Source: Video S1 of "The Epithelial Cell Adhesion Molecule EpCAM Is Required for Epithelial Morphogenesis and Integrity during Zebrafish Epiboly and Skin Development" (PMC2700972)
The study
The authors use zebrafish lacking the epithelial cell adhesion molecule EpCAM (maternal-zygotic epcam mutants) to ask what this protein does in the outer enveloping layer of the early embryo and later in the two-layered larval skin.

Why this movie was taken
It is the wild-type control, paired with a movie of a mutant of the same age, for looking at leukocytes (innate immune cells) in the skin and fin tissue. A live, anaesthetised 2-day-old embryo was embedded in low-melting agarose and filmed with Nomarski (DIC) optics through a 40x water immersion lens. There is no fluorescent marker; grey levels are optical contrast only. Single panel: tail tip region ventral of the notochord and directly posterior of the flexure connecting caudal artery and caudal vein; anterior left, dorsal up. One photo every 30 s, played at 10 frames/s; 39 frames, so about 19 min if each frame is one photo. No clock or scale bar is visible.

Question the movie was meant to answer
Are leukocytes seen in this region of a wild-type tail, and if so, how many, where, and what do they do over time?

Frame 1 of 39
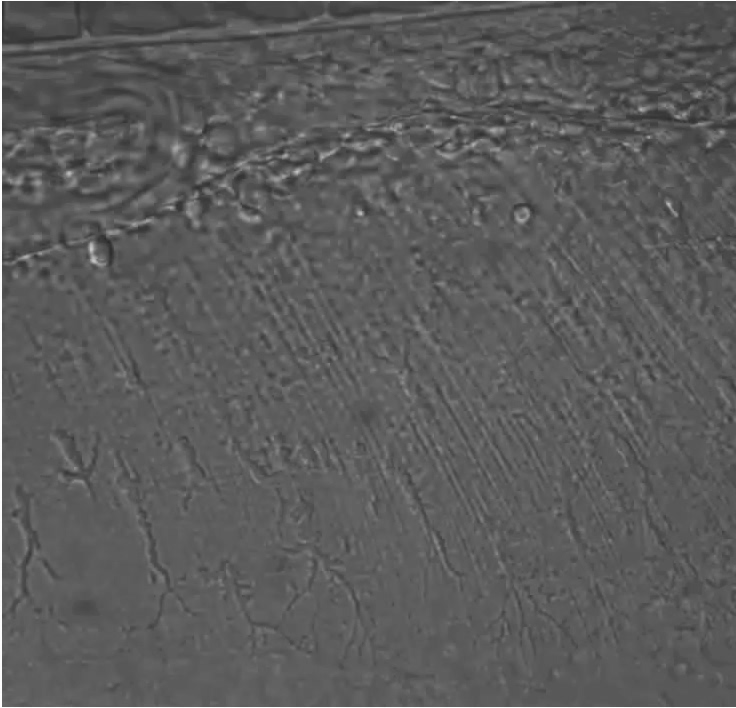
The wild-type tail here is a living boundary between a blood supply and a thin, nearly transparent fin fold. Beneath the notochord, the caudal artery turns back into the caudal vein, and smooth nested contours around granular contents near the anterior edge probably mark that loop, either as vessel walls or as blood blurred during the exposure. The ventral fin fold is two sheets of two-layered epidermis with a narrow matrix space between them. Fine parallel ridges running distally are most likely actinotrichia, the collagen-rich rods that stiffen the fold, and the branched cells are probably fin mesenchymal cells, which in other work migrate out of the body along those rods (PMC5805328); their processes point toward the fin margin.

In other zebrafish work, macrophages and neutrophils at this age leave the blood or nearby haematopoietic tissue and crawl through such tissue, gathering where epithelium is damaged. This control therefore tests how many patrol a fin whose epidermis has normal EpCAM, the baseline for judging the mutant.

At the start, the fold looks orderly, with no cluster of rounded cells. One compact, refractile cell sits just ventral to the body-fin boundary below the vessel loop, a smaller pale body hangs from the same boundary just posterior to it, and a small round body lies farther posterior in the proximal fin. Any of them could be a leukocyte, but a still DIC image cannot establish that; crawling and shape change would be the stronger evidence.

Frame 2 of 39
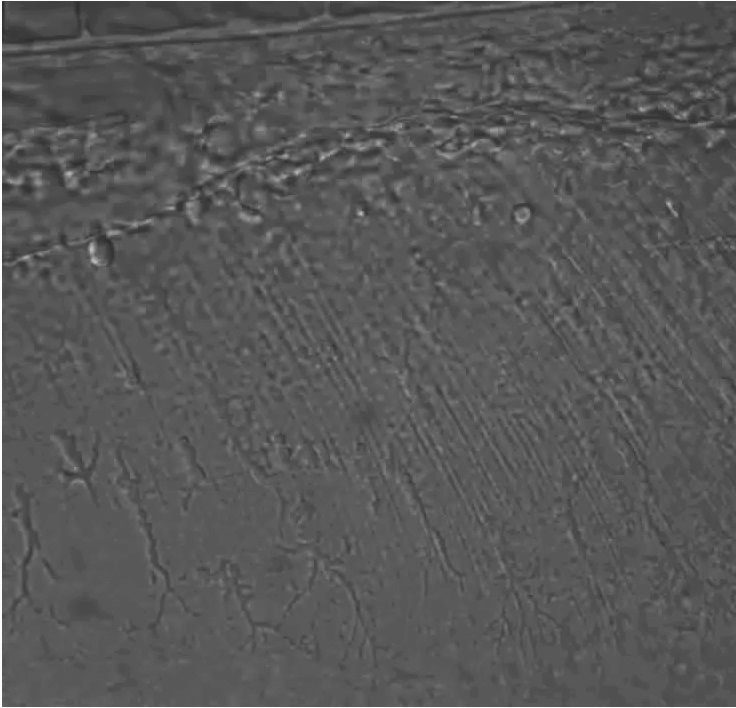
Blood is probably streaming round the artery-to-vein bend, because the curved contours there have faded over about 30 s and the granular contents have a different pattern, while the nearby body-fin boundary stays put. Fixed vessel walls should persist, so the contours were more likely streaks left by blood cells rounding the bend. Farther posterior, between the notochord and the boundary, a cluster of fine upright outlines has also been redrawn although the tissue above and below it has not, so something there is free to move as well.

The fin fold itself is quiet. The mesenchymal cells and the actinotrichia-like ridges hold their positions. The compact cell below the boundary, the pale body just posterior to it and the round body in the proximal fin neither shift clearly nor send out a visible protrusion. Zebrafish leukocytes elsewhere often crawl several micrometres per minute, so this stillness slightly weakens them as active migrants. It does not exclude a resting leukocyte, and one interval is too short to decide.

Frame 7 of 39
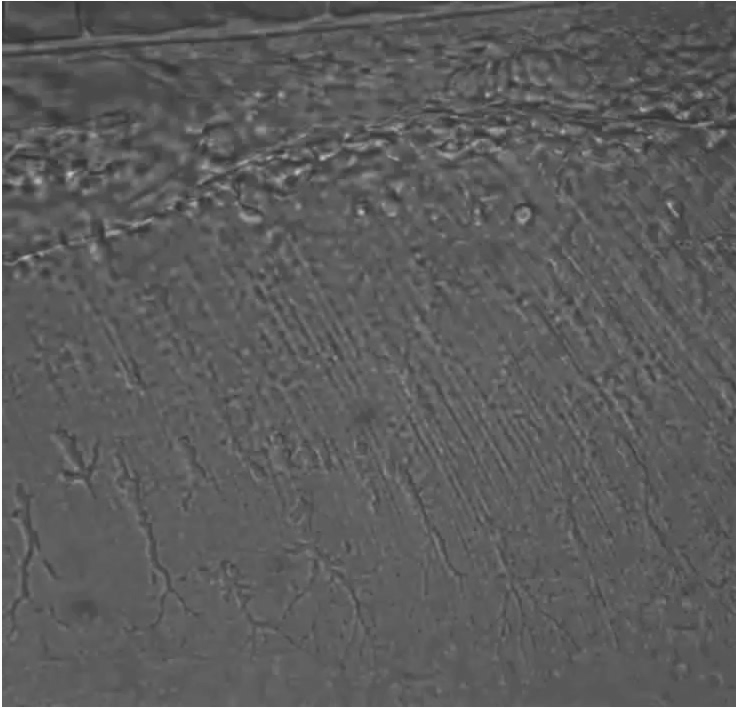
The compact cell below the body-fin boundary is probably a leukocyte squeezing out of the fin and back toward the body. It shrank only slightly at first. Then, over about 1.5 minutes, a knob grew on the dorsal side of the line while the ventral body dwindled, giving a waisted shape, and now only a narrow remnant spans the line. That exchange of volume across a fixed barrier suggests an actomyosin-driven cell deforming to pass a small gap, so its earlier stillness was no evidence against an active migrant. The smaller pale body hanging from the boundary just posterior to it shrinks up against the line over the same minutes and is almost gone; it may be a second such cell, or both may be slipping out of focus, although the boundary beside them and the round body keep their contrast.

The changing contents just dorsal to the line suggest that it may be the ventral wall of the caudal vein. If so, this could be re-entry into the blood, or only a move into perivascular tissue.

Farther posterior, between notochord and boundary, a fan of slender profiles is redrawn in almost every photo while its surroundings stay fixed. In the proximal fin a mottled patch has rounded up in place into a small body, identity unknown. The round refractile body and the mesenchymal cells stay put, and no leukocytes are gathering.

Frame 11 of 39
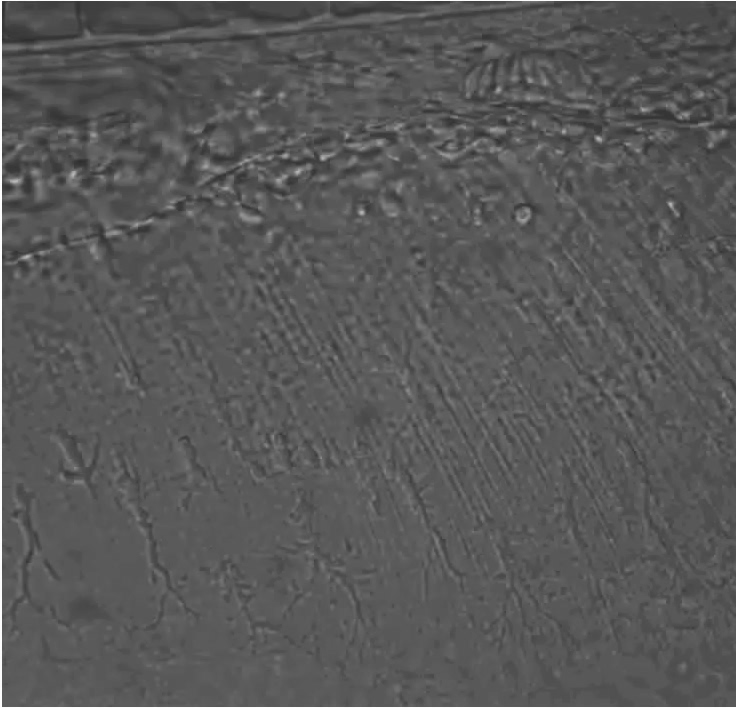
The presumed leukocyte at the body-fin boundary has stalled rather than finished crossing. Over about two minutes its narrow remnant stays lodged across the line, with the part on the fin side still in place and the dorsal knob, if anything, slightly smaller. That weakens my earlier reading of a cell leaving the fin: this may be a trailing tail held in a tight gap, residual material, or a fixed attachment the cell had only been lying against.

Farther posterior, between the notochord and the boundary, the fan of slender profiles now reads as a row of separate elongated cells standing side by side, each about as long as the compact cell was. They barely move for a minute, then tilt together into a sharper fan. Flattened, oval red blood cells seen nearly edge-on and pooled in a side channel of the vessels would look and behave like this, and in the companion mutant movie single lens-shaped cells drift through the same stretch. A folded skin cell or a spread macrophage is less likely, though DIC alone cannot identify them.

Blood probably keeps flowing, because the vessel loop's contents differ from moment to moment. The rounded bodies and branched mesenchymal cells hold position, and no leukocytes gather in the fin.

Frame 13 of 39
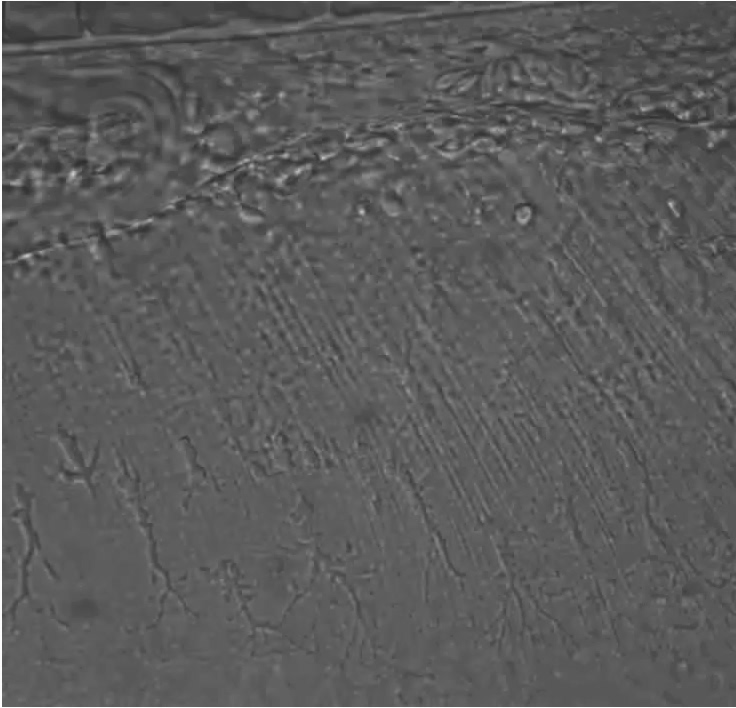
The row of slender cells between the notochord and the body-fin boundary is being jostled. Two leaf-shaped cells now lie tipped forward at its anterior end, outside where the row ended a minute ago, and the parallel profiles behind them have re-packed, while tissue on either side stays put. Cells that change tilt within 30 s are loose in fluid rather than built into a tissue, which fits pooled red blood cells pushed by the pulse better than a macrophage extending ruffles, though a very active ruffling cell is not excluded.

The nested contours at the vessel loop have returned, more strongly and in a wider set of arcs than at the start. Arcs that come and go in differing numbers fit streaks of blood cells rounding the bend, following the inside of a vessel whose own wall is not clearly seen.

The remnant at the boundary remains lodged, increasingly like a fixed attachment. The rounded bodies and mesenchymal cells stay still, and no leukocytes gather in the fin.

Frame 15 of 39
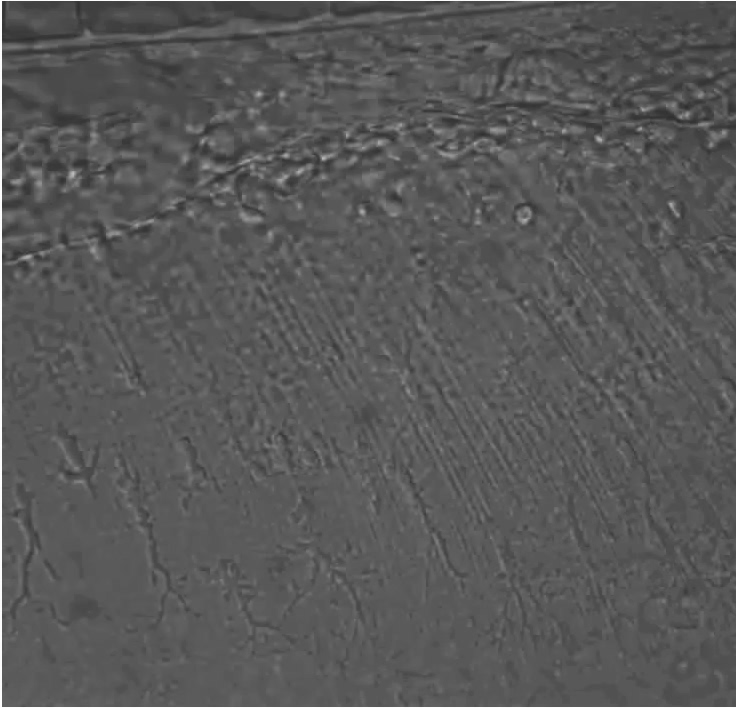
The cells in the row between the notochord and the body-fin boundary have swung back into line. The two tipped, leaf-shaped cells at the anterior end were gone within one 30 s step, leaving a row of parallel profiles whose anterior edge lies farther back; the row then held that packing unchanged for the next 30 s. No cell extended a protrusion or crawled away. Sudden re-packing followed by a pause would suit blood cells pushed about by an irregular pulse in a slow side channel, and argues further against a macrophage probing the tissue.

The curved contours at the vessel loop faded over the same interval. Since the tissue around both places kept its detail, a change of focus is unlikely to explain either, and both may answer to the same blood flow.

The fin tissue remains quiet: the remnant stays lodged across the boundary, and the refractile round body and mesenchymal cells hold position. About seven minutes in, no cell has shown sustained crawling, so this healthy fin has no definite leukocyte yet.

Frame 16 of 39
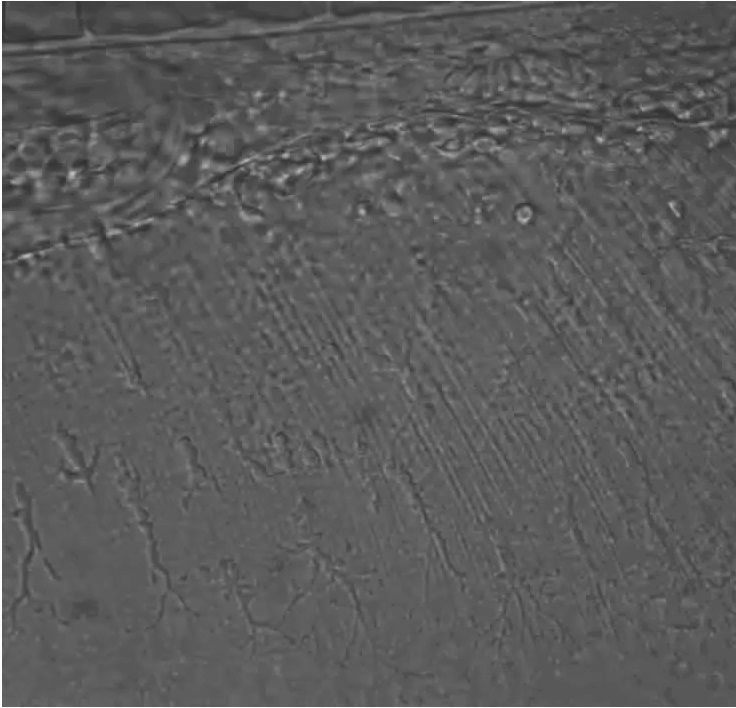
The circulation's turning point is easier to read again. Smooth, nested contours sweep down the posterior side of the bend and round to the venous side, so they probably follow the vessel. Blood moving through that path would blur into such streaks, so their return says more about flow than about a wall. Inside the curve, several rounded cells keep roughly the same positions; they may be part of the haematopoietic tissue known to lie between caudal artery and vein, rather than passing blood cells.

The row of slender cells farther posterior re-packs in this same 30 s step, with leaf-shaped profiles tipped at its anterior end again. The tissue above and below it does not change, so these are real movements of loosely held cells, probably blood cells nudged by the pulse.

In the fin, the boundary remnant, refractile round body and mesenchymal cells hold still. No leukocyte is seen crawling or arriving.

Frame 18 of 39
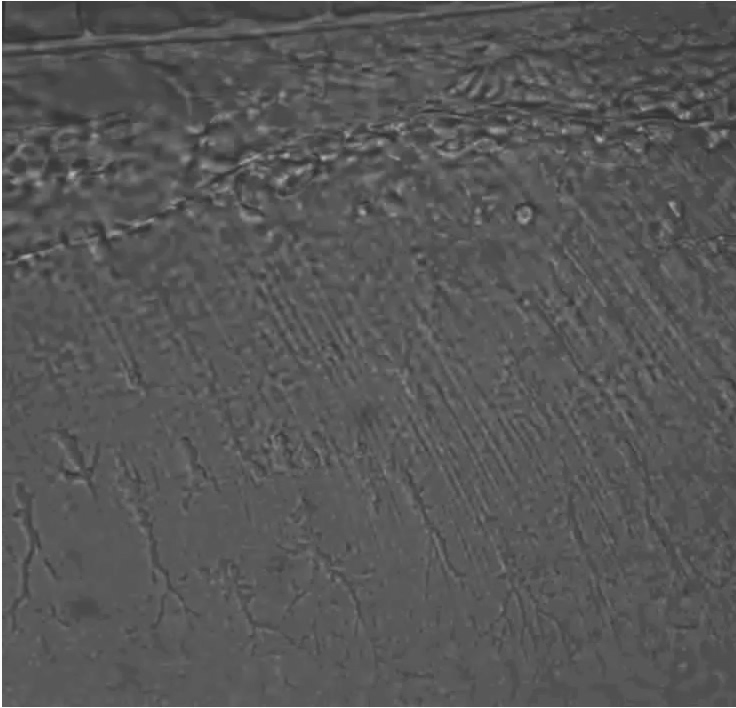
Blood cells rounding the artery-to-vein bend remain the better explanation for the smooth nested contours. They break up within 30 s and are gone by the next photo, while the rounded cells inside the curve and the body-fin boundary beside them stay in place. A focus change should have altered these neighbours too. A thin curved line now visible between the notochord and the bend may be the actual arterial wall, seen more clearly without the streaks, or a single streak at the edge of the stream.

The row of slender cells changes its packing twice in this minute, leaning into a steeper fan by the last photo, without the row as a whole travelling. Blood cells held in a side channel and rocked by the pulse would do this.

In the fin, the boundary remnant, refractile round body and mesenchymal cells hold position. The pale outline beside the small body in the posterior proximal fin was already there and does not move, so there is still no definite leukocyte.

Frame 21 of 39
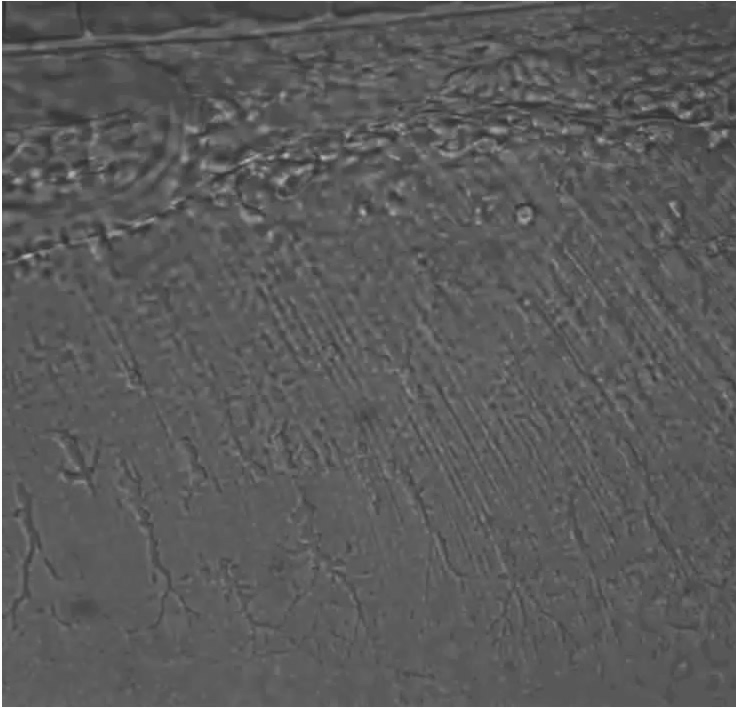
Pulsing blood flow probably drives the changes at the artery-to-vein bend. The thin line I took for the arterial wall sharpens, gains a parallel streak beside it over the next two photos, then weakens as the nested contours return just inside it. A heart beating many times per 30 s interval would be caught at arbitrary phases, so wall and contents could look different each time without any slow change in the vessel.

The row of slender cells also re-packs at every step, ending with leaf-shaped profiles at its anterior end, while the tissue flanking it keeps its detail. The same pulse reaching a slower side channel could rock these cells, so both sites may report one circulation.

In the fin, the boundary remnant, refractile round body and branched mesenchymal cells hold position. The faint outline beside the small posterior body has not clearly travelled, which weakens the idea of an arriving cell. About ten minutes in, this wild-type fin still shows no definite crawling leukocyte.

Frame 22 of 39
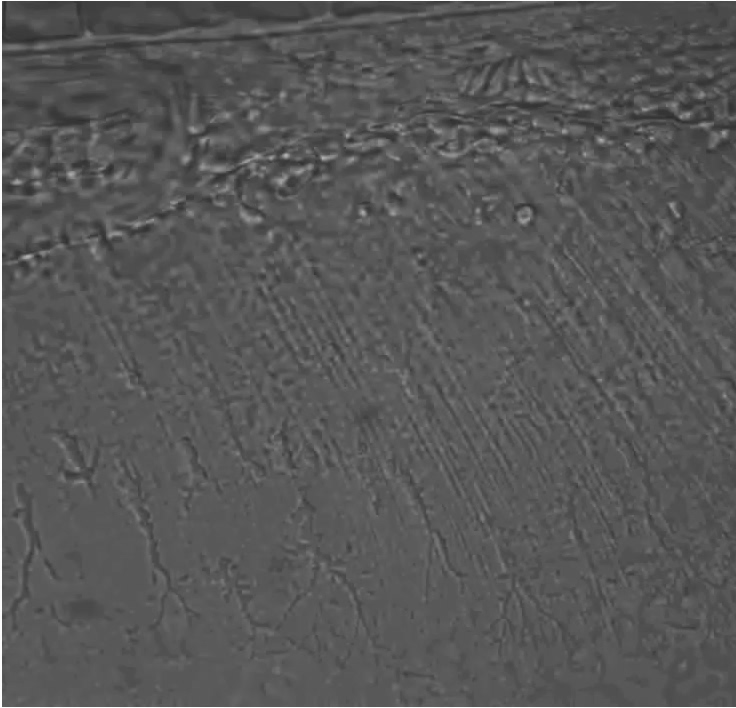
The fin itself did nothing visible in this 30 s; the change is again confined to the body side of the boundary. At the artery-to-vein bend the nested contours fade, leaving short upright streaks at its posterior edge, as blood caught at another phase of the pulse would. The rounded cells inside the curve keep their outlines meanwhile, so they are probably resident tissue, perhaps haematopoietic, around which the blood turns.

The row of slender cells drops its tipped anterior profiles and closes into a more even fan. The tissue around it is unchanged, so the cells themselves have shifted, which suits pooled blood cells better than a fixed sense organ such as a neuromast, whose cells are bound together.

The boundary remnant, refractile round body and branched mesenchymal cells keep their shapes and positions, so there is still no definite crawling leukocyte.

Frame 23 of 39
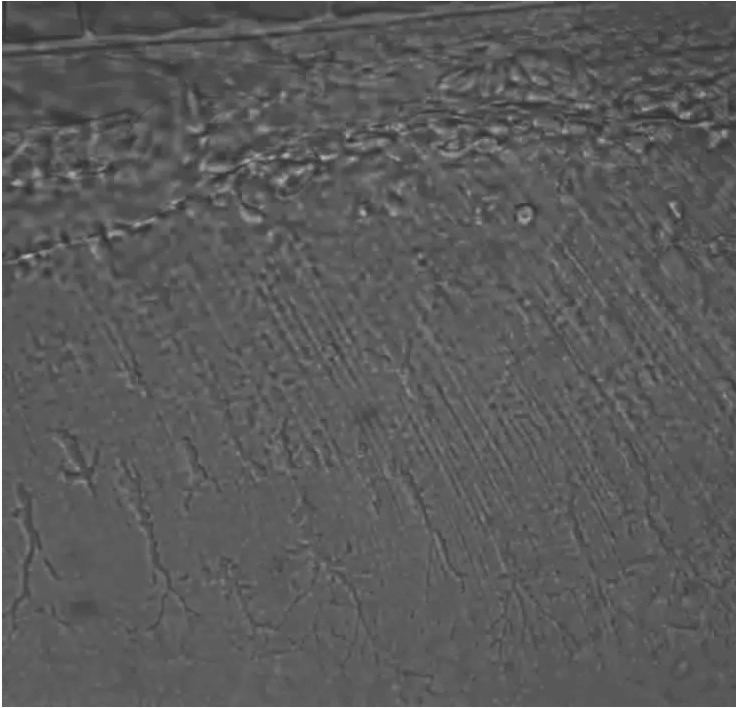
The fin is still quiet, and the moving parts are again on the body side. The row of slender cells re-packs in this 30 s step, with leaf-shaped profiles tipped at its anterior end, while tissue immediately above and below it stays the same; loosely held cells, probably blood cells in a side channel, have been pushed again. The nested contours at the artery-to-vein bend do not clearly return with it; the upright streaks there merely weaken and only faint curves remain. Flow through the bend and jostling of the row therefore need not coincide in any one photo, as expected if each photo catches a different moment of the pulse.

The boundary remnant, refractile round body and branched mesenchymal cells hold position. The pale rounded outline below the small posterior body is still where it was several notes ago, with only a flicker in contrast, which does not establish crawling. There is still no definite leukocyte.

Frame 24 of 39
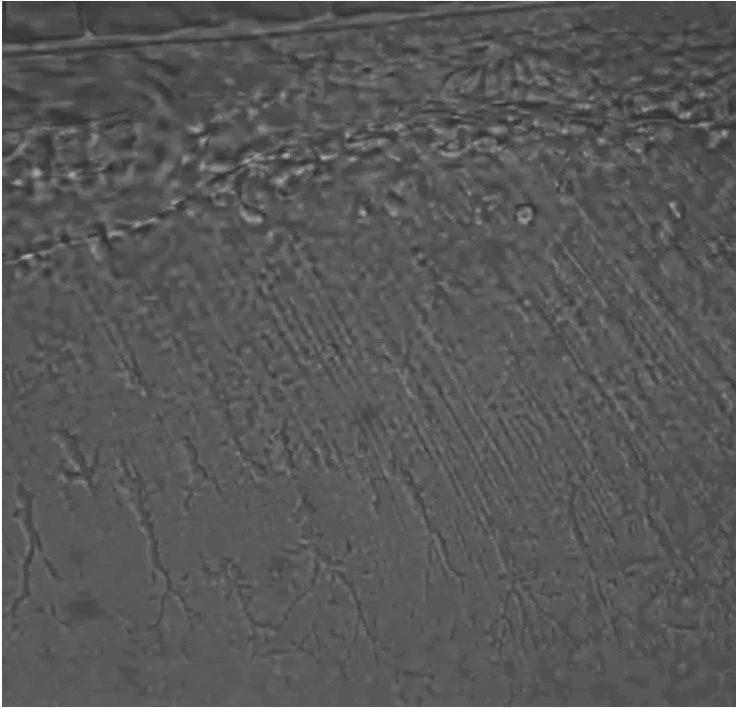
Blood at the artery-to-vein bend and the slender cells farther posterior are both moving, but not in step. Over this 30 s curved contours return at the bend where the upright streaks have gone, while the row of slender cells changes only partly: its anterior leaf-shaped profiles swing more upright and the rest of the fan shifts less. Blood caught at different phases of a pulsing flow probably reshapes the bend. The row, still in its place between notochord and boundary, suits blood cells pooled where flow is slow, since the surrounding tissue shows no change that a shift of depth would bring.

The fin contributes nothing new. The boundary remnant, refractile body and mesenchymal cells hold position, leaving no definite crawling leukocyte.

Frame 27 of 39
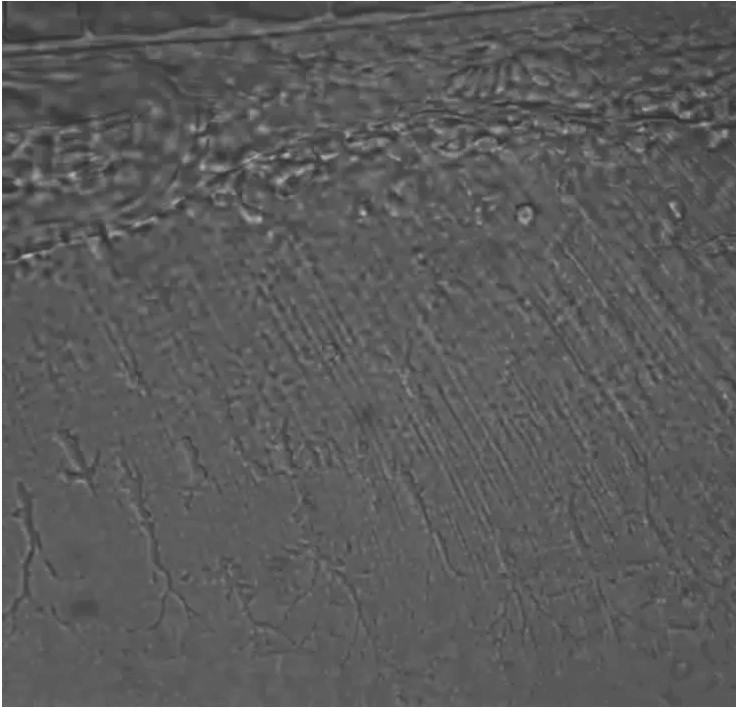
Blood flow probably keeps reshaping the contents of the artery-to-vein bend. Over these 90 s the curved line between notochord and bend sharpens, then weakens. In the last step, fine curved streaks run down the posterior side and along the body-fin boundary, following the path blood would take into the vein. The boundary itself stays put.

Just posterior to the bend, a hook-shaped profile hangs from the boundary into the proximal fin. I had not singled it out before. Its curved side and bright tip keep their place and contrast throughout, so it is more likely a fixed cell border or attachment than a leukocyte extending a process. The cell beside it has, since the start of the movie, slowly taken on a rimmed oval outline; that is reshaping over minutes without travel, perhaps an epidermal or mesenchymal cell, not a crawling leukocyte.

The row of slender cells re-packs at its anterior end, briefly standing as three sharp parallel profiles, as loosely pooled blood cells could. The boundary remnant, refractile round body and mesenchymal cells hold position. About 13 minutes in, no leukocyte is definitely crawling or gathering in this wild-type fin.

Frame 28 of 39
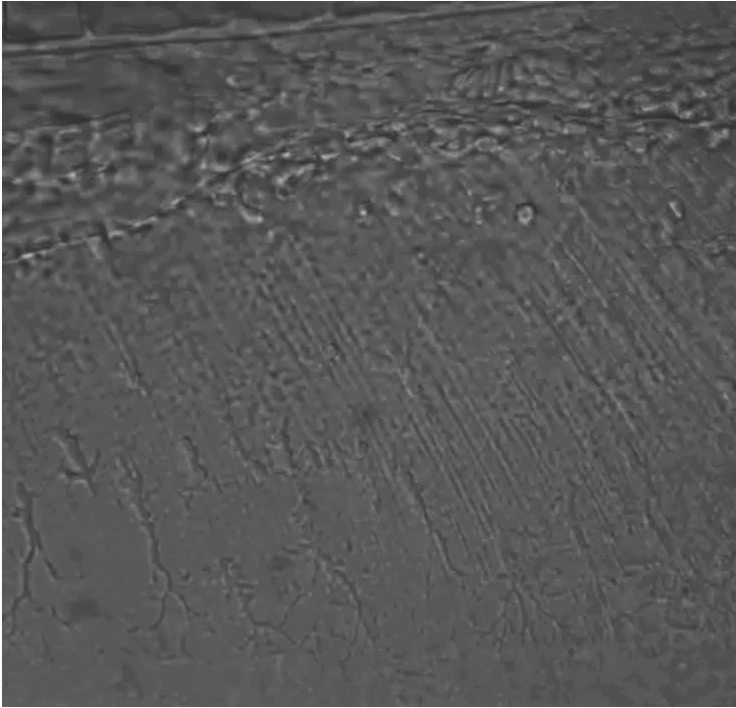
Blood has probably moved on within the artery-to-vein bend. The curved streaks that ran down its posterior side and along the body-fin boundary are gone after 30 s, and so is the line between notochord and bend, while the boundary keeps its shape. That line's complete loss makes the fixed arterial wall I once proposed less likely. A small, bright-edged oval outline now lies just posterior to the bend, toward the row of slender cells. It could be a blood cell on its way between the two or a leukocyte beside the vessel, but with no path leading to it, neither is established. The row itself hardly changes in this step.

The hook-shaped profile just below the boundary keeps its curved side and its bright tip, as a fixed structure would. The boundary remnant, refractile round body and branched mesenchymal cells hold position, so the fin still shows no definite crawling leukocyte.

